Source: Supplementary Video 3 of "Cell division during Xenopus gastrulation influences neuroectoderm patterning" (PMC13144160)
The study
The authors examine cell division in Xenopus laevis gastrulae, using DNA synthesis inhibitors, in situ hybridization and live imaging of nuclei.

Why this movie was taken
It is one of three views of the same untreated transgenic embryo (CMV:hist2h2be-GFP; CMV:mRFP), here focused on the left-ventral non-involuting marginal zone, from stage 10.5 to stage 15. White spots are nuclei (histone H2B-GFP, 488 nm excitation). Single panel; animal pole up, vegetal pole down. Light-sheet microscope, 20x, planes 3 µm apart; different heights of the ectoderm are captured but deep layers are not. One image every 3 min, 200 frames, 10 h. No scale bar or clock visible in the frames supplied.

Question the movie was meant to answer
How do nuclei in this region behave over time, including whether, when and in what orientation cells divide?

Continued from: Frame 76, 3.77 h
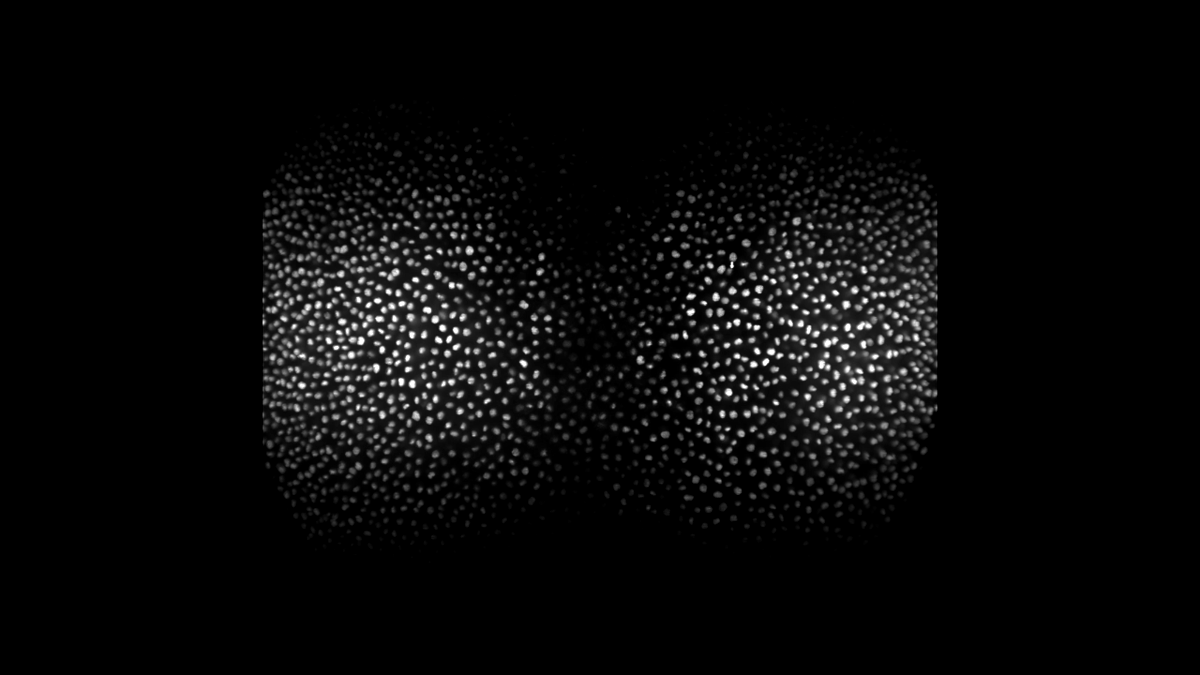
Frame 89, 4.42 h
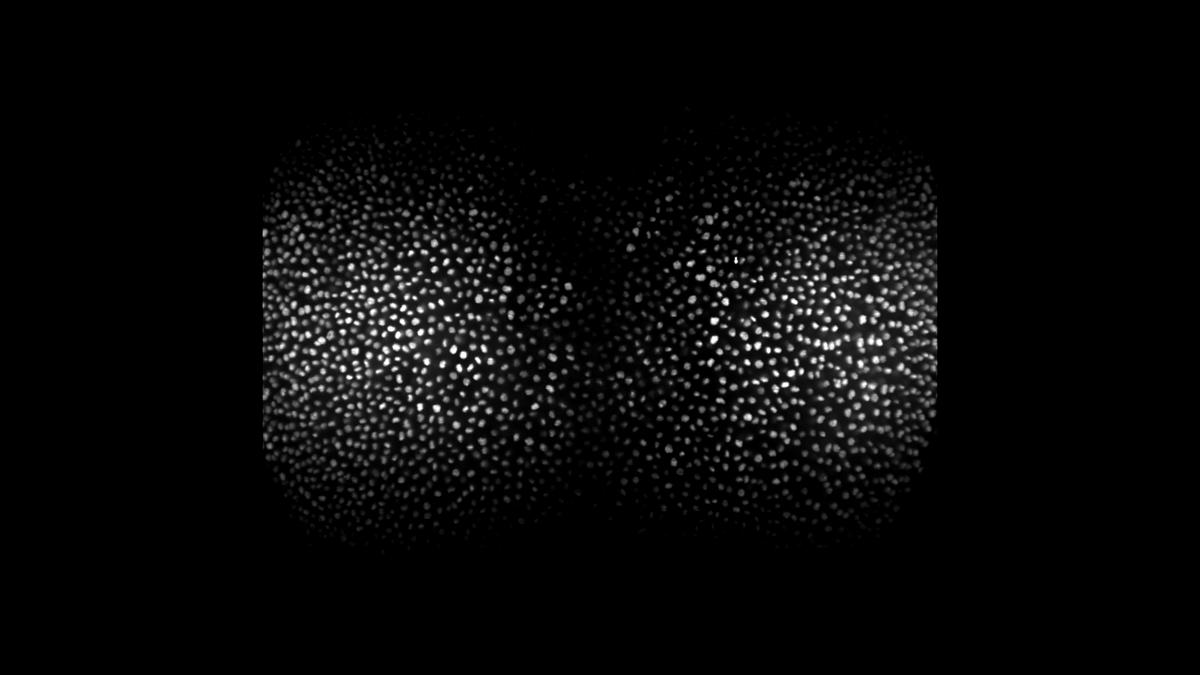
Cell division picks up again slightly in a sheet that slides coherently. At least 85 of about 1,300 visible nuclei divide in these 39 min, more than half of them on the close-up side. Typically a large nucleus turns clumped, flattens into a plate and leaves two small masses within about 10 min, while most neighbours stay in interphase. Two large, rounded nuclei near the inner edge of the close-up stay neighbours and undivided throughout. They move slowly until about 3.9 h, then faster, shifting about as far away from the central band as vegetally.

Animal–vegetal stretching has virtually ceased, so epiboly of this region appears to be over. Nuclei across the band move in the same general direction, and the dorsal companion view shows tissue moving animalward, which again fits a tilt of the whole embryo.

On the flank, transversely elongated nuclei recur in rows at every sampled time. That is too long for metaphases, so many are flattened interphase nuclei, and a short bar is not by itself evidence of mitosis.

The intense body stays nearly still while the sheet passes it, and its two lobes tilt at 4.32 h then realign by 4.42 h, as loose debris would.

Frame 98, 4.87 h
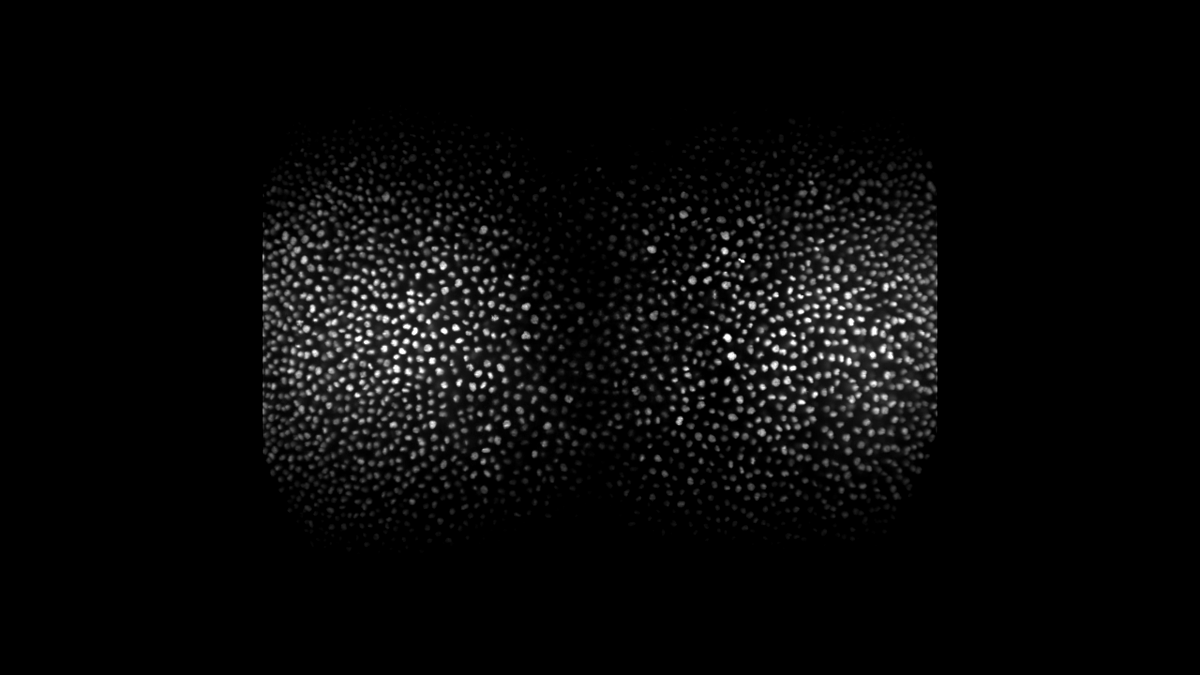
Cells still divide one by one, at about 9% of nuclei per hour, as the ectoderm slides coherently; at least 50 do so across the field in these 27 min. The two large, rounded nuclei near the inner edge of the close-up stay neighbours throughout without dividing and move steadily, both vegetally and away from the central band. Their spacing barely changes, but the line joining them tilts slightly, because the more vegetal nucleus moves farther sideways. Gentle local turning or shear is therefore added to the shared motion, although embryo rotation seen on a curved surface could produce the same tilt. No net stretching of the sheet is measurable.

Nearer the band, a short transverse bar at 4.82 h is probably replaced by two small masses by 4.87 h. If they match, this cell divided along the animal–vegetal axis. On the flank, nuclei remain in transverse rows.

The intense body stays upright until 4.57 h, then turns progressively until nearly transverse by 4.82 h, while making almost no vegetal progress. Its lobes never draw apart, which fits loose debris better than anaphase.

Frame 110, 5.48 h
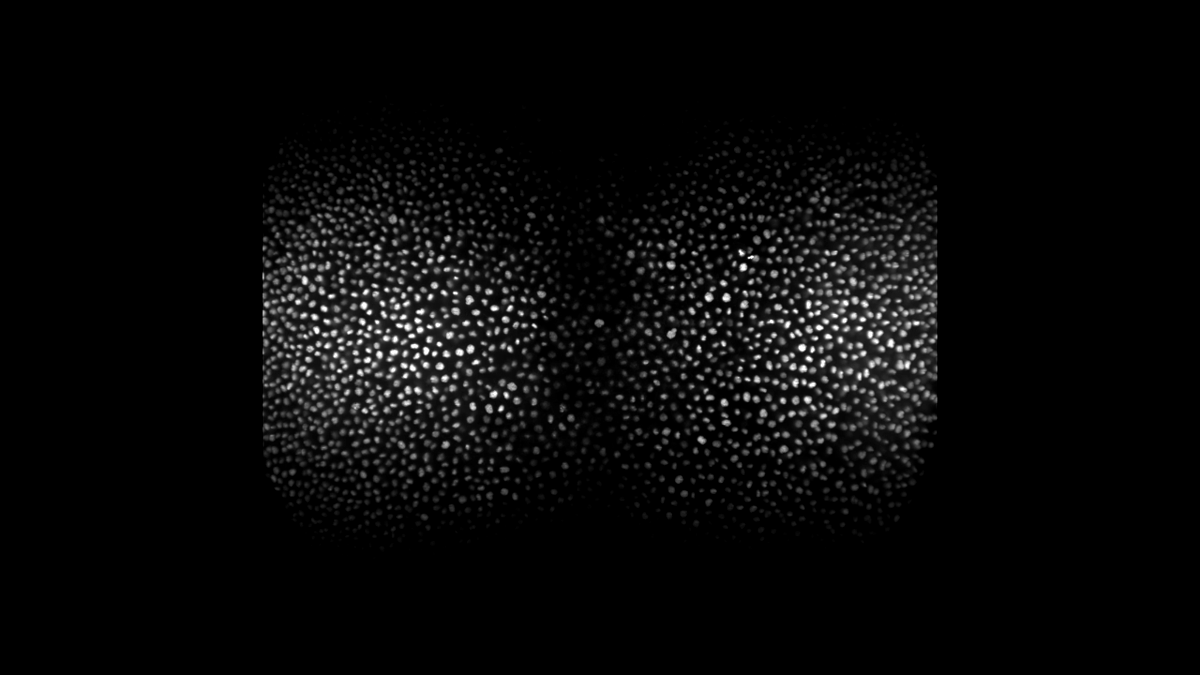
Large nuclei that had stayed undivided now enter mitosis one after another. Of the two large neighbours followed earlier, the more vegetal condenses from about 4.97 h into an oblique plate at 5.03 h and is gone within two frames. The other turns ragged, as in prophase, at 5.23 h and is a plate by 5.28 h. Farther toward the animal side, a large, lobed nucleus clumps at 5.43 h and is a compact plate at 5.48 h. The next nucleus vegetally stays rounded, so entry is cell by cell, about 12–15 min apart, rather than in a burst. Prophase to plate takes only 3–6 min, after an interphase of at least 1.5 h in the first pair. Their daughters cannot be paired with confidence, so their division axes remain unknown. About 70 divisions across the field in these 36 min keep the rate near 8% per hour.

A separate pair of rounded nuclei keeps its spacing while moving obliquely, so the sheet remains coherent. The older intense body tilts back and forth and shifts sideways about half as far as its neighbours, with no vegetal progress. It is probably loose debris dragged over the sheet, distinct from the newly condensed plate beside it.

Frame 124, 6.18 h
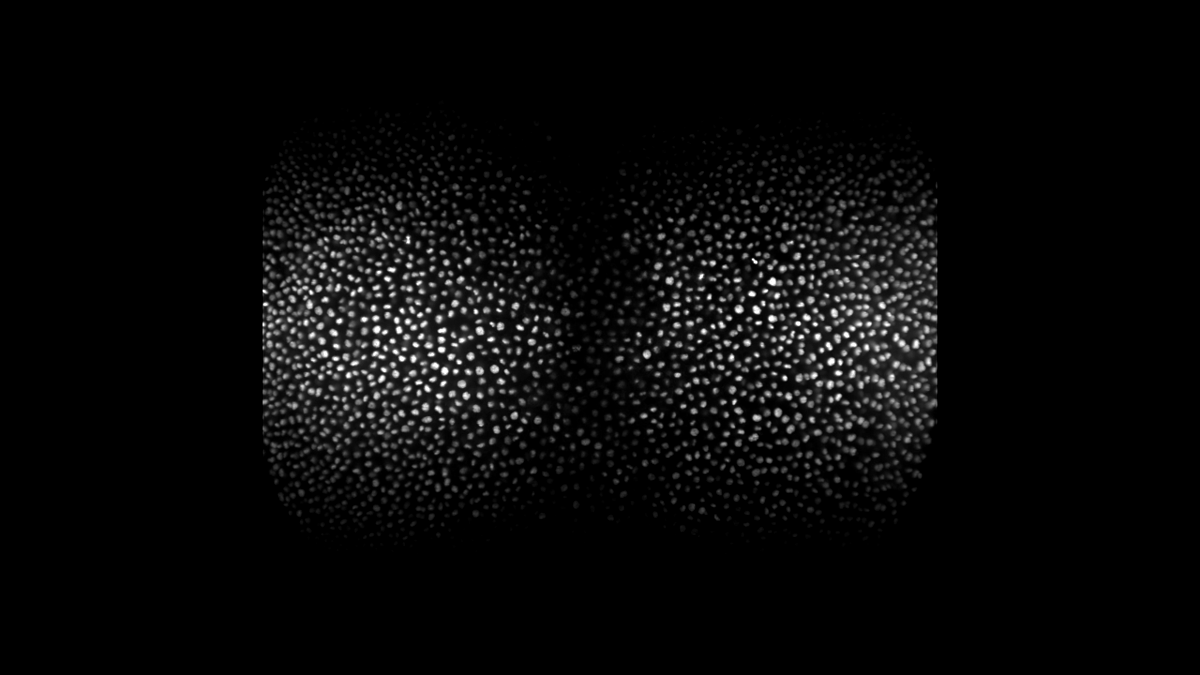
Large nuclei continue to leave interphase singly, but division slows across the sheet. The plate formed at 5.48 h thins to a faint bar at 5.58 h and is gone by 5.63 h, a metaphase of about 6–9 min. Another large, lobed nucleus becomes a plate at about 5.68 h and is gone by 5.83 h. Near the band side of the close-up, a third stays rounded until about 5.93 h, is clumped at 5.98–6.03 h, and is an intense bar from 6.08 to 6.18 h, first lying near the animal–vegetal axis and then tilting. Daughters are not yet evident. Across the field the rate falls to about 5% of nuclei per hour, roughly half that of the previous hours.

Two bright neighbouring nuclei stay undivided and keep their spacing for all 42 min. Their vegetal movement slows and nearly stops after about 6.08 h, while they keep moving away from the central band. In the companion view of the opposite ventral flank, tissue moves sideways the other way. A single rotation would carry both flanks the same way, so ectoderm on both sides is probably being drawn toward the dorsal midline.

The older intense body is nearly stationary after 5.58 h as nuclei pass it, again suggesting loose debris.

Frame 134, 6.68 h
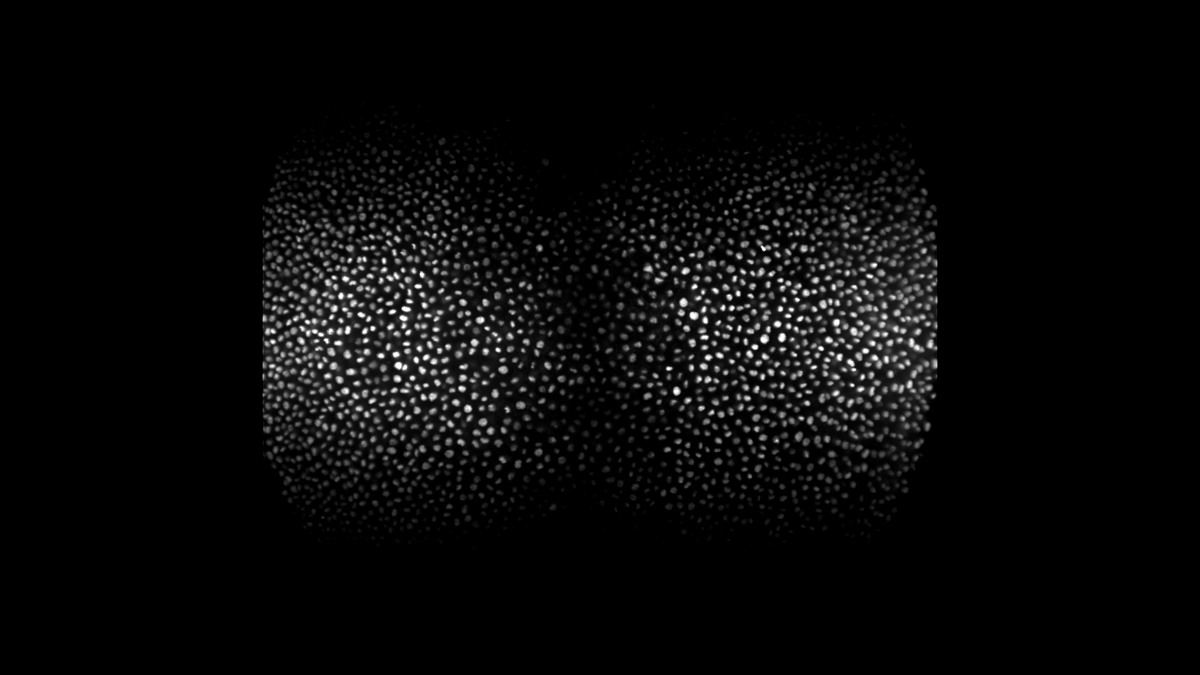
The ectoderm resumes its vegetal movement as a coherent, mostly interphase sheet. Two bright neighbouring nuclei near the centre of the close-up, probably the pair followed earlier, stay undivided and keep their spacing for all 30 min, moving about as far away from the central band as vegetally. The near-stop in vegetal movement at about 6.1 h was therefore only a pause.

Nuclei closer to the band travel roughly a quarter to a third farther vegetally than this pair, and those on the far flank only about half as far. On the opposite ventral flank tissue also moves vegetally, while the dorsal side moves animalward about twice as fast. A tilt of the whole embryo about its left–right axis predicts both the gradient and the opposite dorsal motion. The sideways part is different: it runs in opposite senses on the two flanks, so it needs dorsal convergence. Division is sparse, at about 3% of nuclei per hour.

The intense body, probably the same one throughout, jumps animalward between 6.18 and 6.28 h, against the sheet. It lingers there until about 6.53 h, then returns vegetally by 6.68 h, faster than the nuclei. No epithelial cell here moves like this, so it is most likely loose debris outside the sheet.

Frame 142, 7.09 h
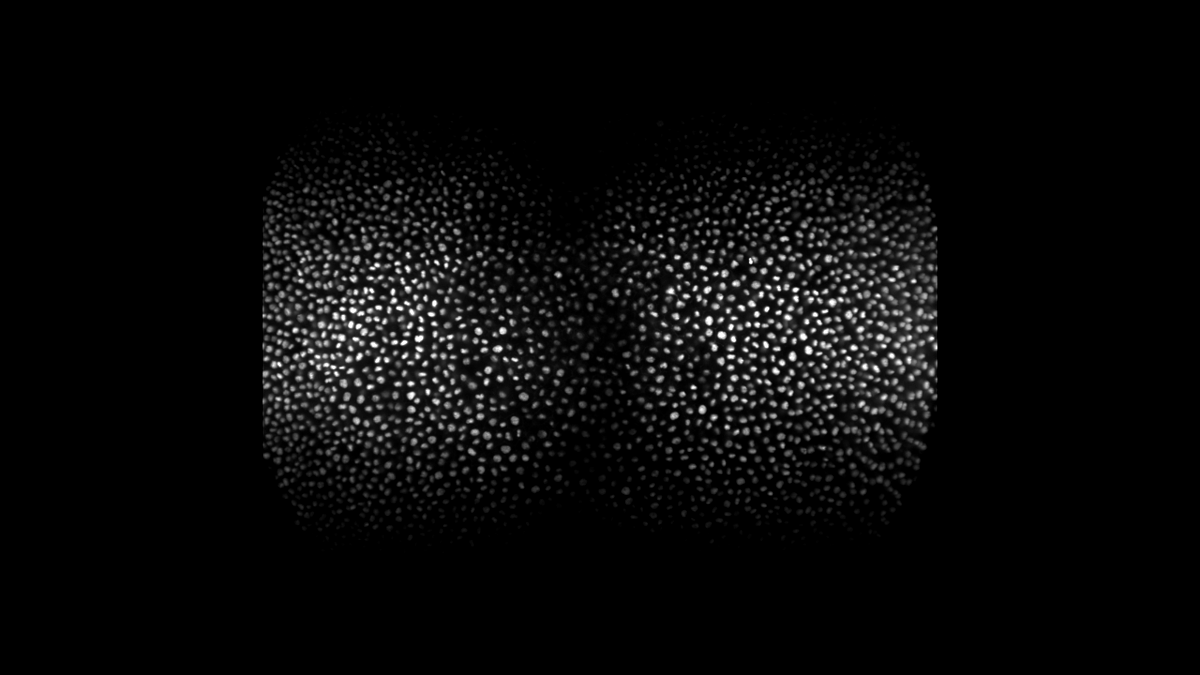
The ectoderm keeps sliding as a coherent, mostly interphase sheet, but its vegetal motion is uneven. Two bright neighbouring nuclei, with a third several cell diameters vegetal to them, stay undivided for all 24 min. All three move vegetally fastest between about 6.73 and 6.88 h and slow thereafter, while their shift away from the central band continues steadily. The distance from the pair to the third nucleus hardly changes, so the tissue between them shows no measurable stretching along the animal–vegetal axis. Nuclei across the band again travel farther vegetally, by half or more. Whole-embryo tilt about the left–right axis best explains the vegetal part of the motion, because the dorsal side moves the opposite way. The sideways part runs in opposite senses on the two ventral flanks, so it probably reflects ectoderm drawn dorsally.

The intense, lobed body moves vegetally until about 6.88 h and then nearly stops, partly matching the sheet's timing, yet it drifts sideways toward the band, opposite to the nuclei. This supports loose debris that is influenced by embryo movement but not anchored in the epithelium. Division is sparse, below 3% of nuclei per hour, with no local burst.

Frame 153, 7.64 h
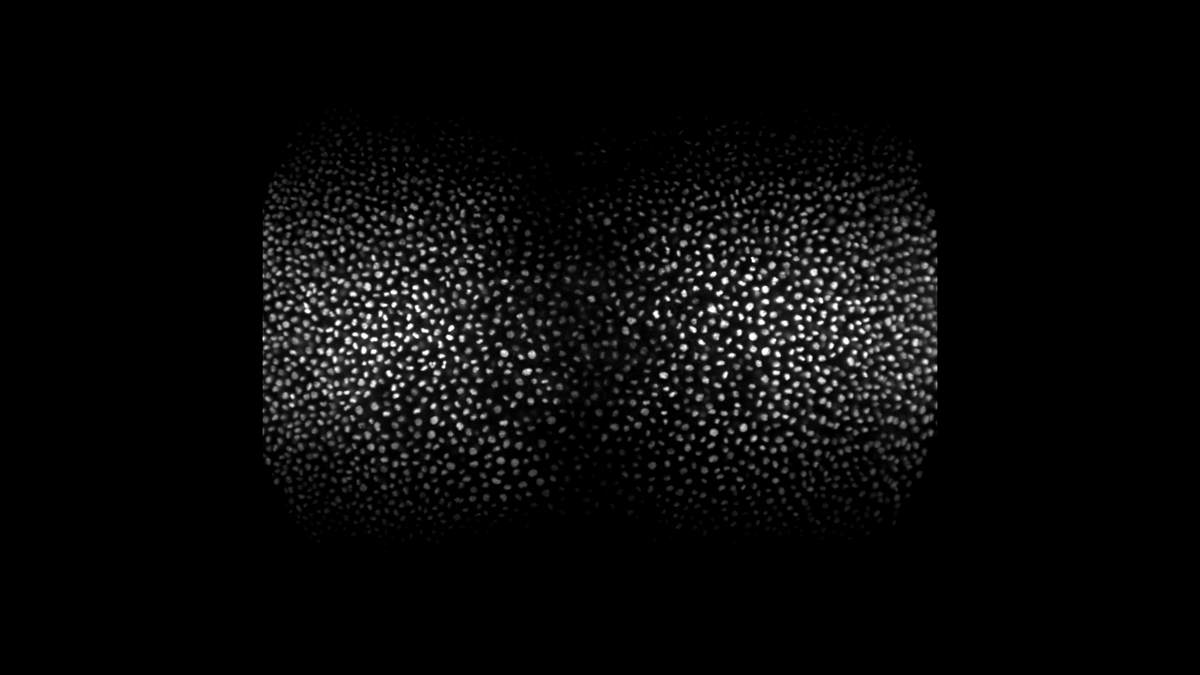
The ectoderm's shared motion swings sideways. The two bright neighbouring nuclei and the third nucleus vegetal to them stay undivided throughout these 33 min, but now move about two and a half times as far away from the central band as vegetally, where the two shifts were recently closer to equal. Vegetal progress almost pauses between 7.19 and 7.29 h, while the sideways movement continues.

Recognisable nuclei across the band move farther vegetally but only about 60% as far sideways, so the transverse gap between the two groups widens by several percent. On the opposite ventral flank the motion is mirrored, toward the dorsal side and faster nearer to it. Ventral ectoderm is therefore being pulled apart transversely toward the dorsal midline from both sides, which rotation cannot produce. The animal–vegetal spacing of the three nuclei barely changes.

The intense body stays fixed as this sheet passes, as debris outside it would.

Most cells remain in interphase, and only about 2% of nuclei per hour are seen to divide; one ragged, bright H2B mass near 7.34 h is an isolated candidate mitosis, without traceable daughters.

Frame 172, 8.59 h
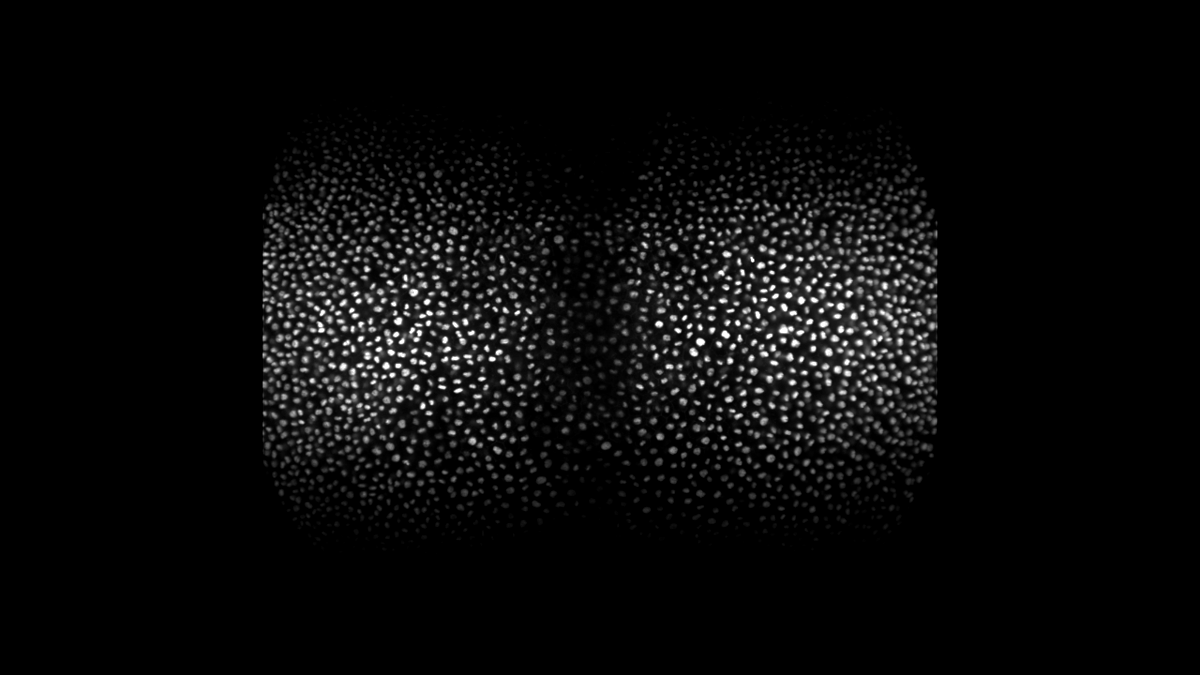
The ectoderm now slides mainly sideways, as a coherent sheet that is still mostly in interphase. A bright cluster of overlapping nuclei keeps its recognisable form for all 57 min, moving away from the central band about three to four times as far as vegetally, at a nearly steady sideways pace. A large nucleus just across the band shows a similar sideways shift late on.

Whole-embryo rotation does not explain this, because tissue on the opposite ventral flank moves the other way and the two halves of the companion dorsal view converge on the midline, where neural folds are forming. This sheet also stretches by about 6% transversely. From other work, surface ectoderm is pulled passively toward the midline by the reshaping neural plate (PMC9340557), so neurulation is probably drawing this epidermis dorsally. If the view is unmirrored, that direction fits the left-ventral side.

The lobed body stays in place while nuclei pass, only changing tilt, which fits debris held outside the sheet.

Division is rare, at most about 2% of nuclei per hour, with no local burst.

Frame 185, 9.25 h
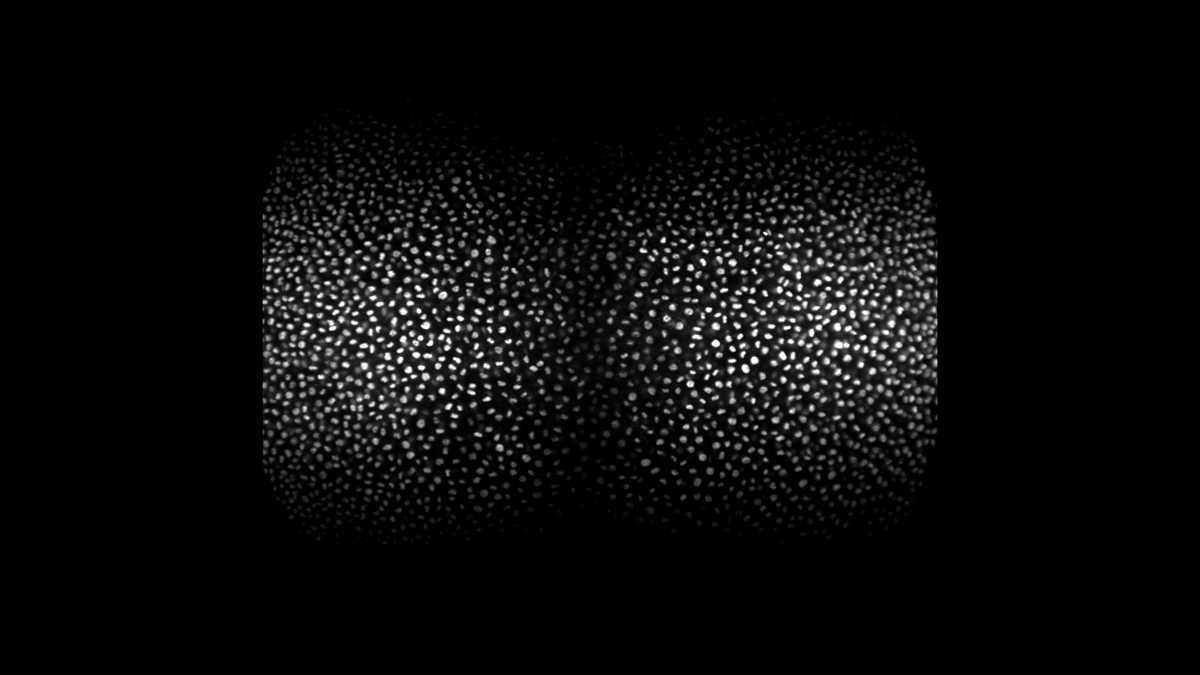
The ectoderm keeps moving dorsally as a coherent, mostly interphase sheet. Two large, bright nuclei in the close-up stay undivided and keep their spacing for all 40 min, moving about three times as far sideways as vegetally. A large nucleus on the other side of the dim band moves by nearly the same amount and passes through the band intact, strong support for the band being an illumination or viewing effect rather than a tissue boundary.

A nucleus beside the band but much farther vegetal moves only about three-quarters as far sideways, and tissue farther from the dorsal side moves less still, so the sheet stretches transversely by about 5%. Pulling from the dorsal side predicts this gradient. Rotation around the animal–vegetal axis does not, because the opposite ventral flank is moving the other way, also toward the forming neural folds.

The lobed body now drifts animalward, against the sheet, and dims. It is probably mobile debris in the surrounding fluid.

No local burst of division is evident, and fewer than 1% of nuclei per hour are seen to divide.

